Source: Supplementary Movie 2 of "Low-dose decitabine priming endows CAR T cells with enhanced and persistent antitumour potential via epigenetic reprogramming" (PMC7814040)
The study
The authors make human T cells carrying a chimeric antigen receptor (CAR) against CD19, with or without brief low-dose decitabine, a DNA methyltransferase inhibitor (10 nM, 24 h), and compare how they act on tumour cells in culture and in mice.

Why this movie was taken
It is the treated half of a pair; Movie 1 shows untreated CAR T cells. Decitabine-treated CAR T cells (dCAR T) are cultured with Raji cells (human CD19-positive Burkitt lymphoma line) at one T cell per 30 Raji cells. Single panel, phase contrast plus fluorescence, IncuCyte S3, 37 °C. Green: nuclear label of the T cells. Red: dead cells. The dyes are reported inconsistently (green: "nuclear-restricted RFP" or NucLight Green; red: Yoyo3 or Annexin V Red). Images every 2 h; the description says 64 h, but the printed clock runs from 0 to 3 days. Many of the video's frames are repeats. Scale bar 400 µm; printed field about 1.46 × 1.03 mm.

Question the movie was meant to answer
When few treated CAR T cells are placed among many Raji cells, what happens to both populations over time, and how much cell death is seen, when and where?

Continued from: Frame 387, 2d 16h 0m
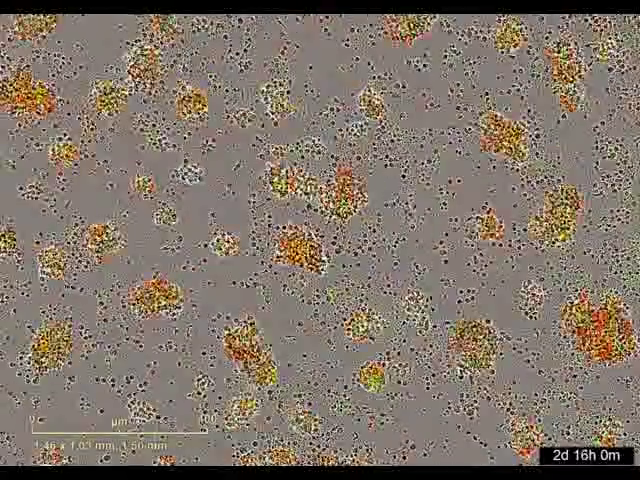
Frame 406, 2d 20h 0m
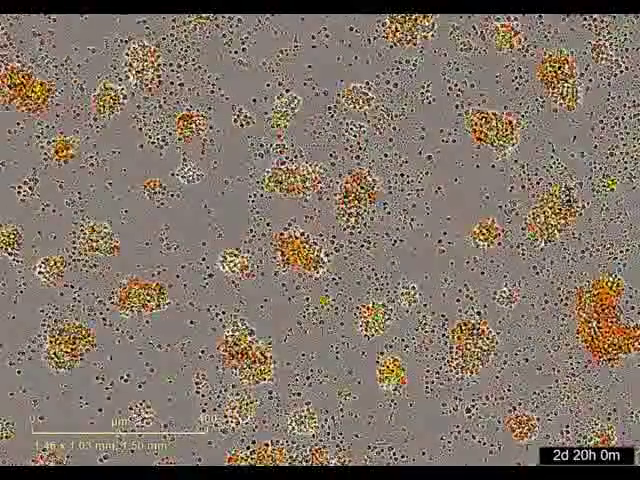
CAR T cells and Raji cells keep sorting into separate mixed masses, and surviving Raji cells are drawn into contact with T cells as they do. At the centre, the two clusters joined by a Raji bridge do not merge. By 18 h the bridge has apparently been pulled into the left one, which becomes a compact oval dotted with T-cell label and dead cells, while the right one rounds up across a clear gap. Adhesion within each cluster probably outcompetes the link between them.

At the right edge, a cluster carrying T-cell label lies just above the death-rich mass at 18 h, and by 20 h the two form one crescent with intense death signal. It may have drifted in from outside the field, so pooled corpses could explain much of the gain.

The small, long-spared Raji group between the right-hand clusters has shrunk and shows a few death-stained spots along one side, perhaps the first killing there, though cells have also dispersed. Elsewhere death signal is slightly higher than at 16 h, so killing probably continues slowly. The unstained single cells in the lanes stay numerous but small.

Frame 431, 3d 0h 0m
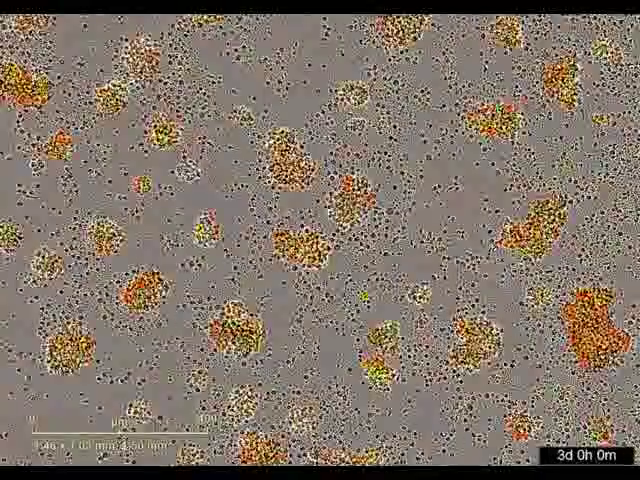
CAR T cells and Raji cells are still joining into mixed masses, and at three days the T cells have thinned the tumour without clearing it. Just left of centre, the small T-cell-labelled cluster and the oval below it stay separate at 22 h but form one elongated mass by 0 h. On the right, a small death-rich cluster approaches its larger neighbour by 22 h and then fuses with it; below centre, two T-cell-rich clusters come into contact. Such unions probably let resident T cells reach new targets, though they also pool corpses. The death-rich crescent at the right edge compacts, so its intensity need not mean new kills.

In a small cluster left of centre, T-cell label now lies opposite a strip of dead cells, consistent with local killing. Yet an unlabelled Raji group nearby survives intact, and the long-spared group on the right persists with faint label, so the possible killing I noted there has not spread. The lanes hold mostly small, unstained cells; the large round cells that filled the field at the start are now scarce outside clusters. T-cell label is far more widespread than at the start, and those small cells may include T cells, making expansion likely but uncounted.

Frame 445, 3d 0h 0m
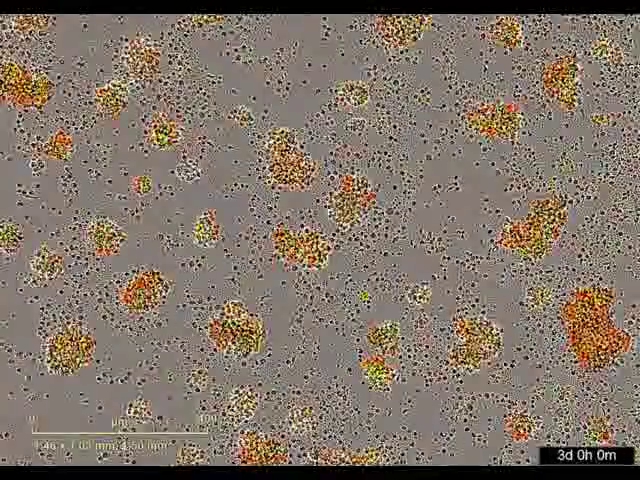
The culture has not advanced: the clock still reads three days, so small shifts in label reflect re-encoding of the same time point, not new killing or T-cell movement. The less smeared image does show that the elongated mass just left of centre keeps a small upper lobe set off by a notch, so its two clusters have joined but not fully blended. Given the partings seen earlier, that union may be reversible.

As an endpoint, this is strong but incomplete control. Death dye marks about 10% of the field, roughly ten times the starting area, almost all in large aggregates that also carry T-cell label, consistent with CAR T cells that persisted, probably multiplied and killed locally, though dying T cells may add to the signal. The lanes hold small cells or remnants, and recognisable Raji cells remain in a few lightly stained groups. With untreated CAR T cells the outcome is opposite: full-size Raji cells cover nearly the whole field, death marks under 1% of it, and T-cell label has not spread. That well began with fewer Raji cells and at least as many labelled T cells, so its seeding should not have favoured the tumour. This supports a benefit of decitabine, but one field of each, with unequal seeding and no counts of either population, cannot measure it.

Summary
CAR T cells recognise CD19 on Raji cells by contact, so clearing 30 targets each requires serial killing, multiplication or both. At 0 h the cells lie dispersed, with sparse T-cell label and scattered dead cells on about 1% of the field. By 4 h they gather into small clumps, and by 10 h into clusters of tens. T-cell label and death signal meet in compact clusters from about 10–12 h. Death-stained area doubles between 12 and 14 h, reaches about 5% by 16 h, and climbs unevenly to about 8% at 1d 14h. It falls back to 5–7% around two days, probably as corpses break up or lose dye, and reaches about 10% at 3d 0h. Aggregates merge, sometimes part, and become fewer and larger, most of them carrying both labels. Meanwhile large round Raji cells become scarce in the lanes, where small unstained cells take over. A few lightly labelled Raji groups survive, so the culture is thinned but not cleared.

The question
T-cell label goes from sparse (0d 0h) to present in most large aggregates (2d 10h, 3d 0h), making expansion likely, but gathering and crowding prevent a count. Raji cells change from a dispersed layer to mixed aggregates; cover falls from nearly complete to about 76–82%, and large cells that can be told apart fall from about 800 at 16 h to about 450 at 3d, though packing hides some. Death rises from 12–14 h, sits almost wholly in clusters after the second day, and shows no advancing front; part of the late gain comes from masses at the field's edges. With untreated CAR T cells (Movie 1), Raji cells stay loosely spread, grow to cover about 98% of the field, and death-stained area stays near or below 1%. The pair therefore favours decitabine-treated cells strongly, but it is one field of each with unequal seeding. Dying T cells, pooled corpses, fading dye and compression prevent measuring kills.

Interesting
Unstained cells in the lanes are smaller than the Raji cells at 0 h: the largest tenth have dark cores of about 9 µm, against 12 µm at the start and 11 µm in the untreated culture at three days. They could be T cells with weak label, shrunken Raji cells or remnants. I am confident they are mostly small, not of their identity. Measure diameters in raw images and stain for CD3, CD19 and viability.

Compact aggregates form with treated T cells but not, in the same hours, with untreated ones, so T-cell activity probably helps build them, and small Raji groups left outside stay almost unlabelled for many hours. Aggregation may keep T cells beside targets yet limit their search elsewhere. I am fairly sure of the pattern, unsure of the cause. Add a Raji-only well, block LFA-1 or ICAM-1, or gently disperse clusters.

Aggregates join and part, as between 1d 16h and 1d 18h. Weak junctions could redistribute T cells among targets, or fluid motion could simply separate clusters. I am confident of the parting, not its function. Label clusters differently and image every few minutes.

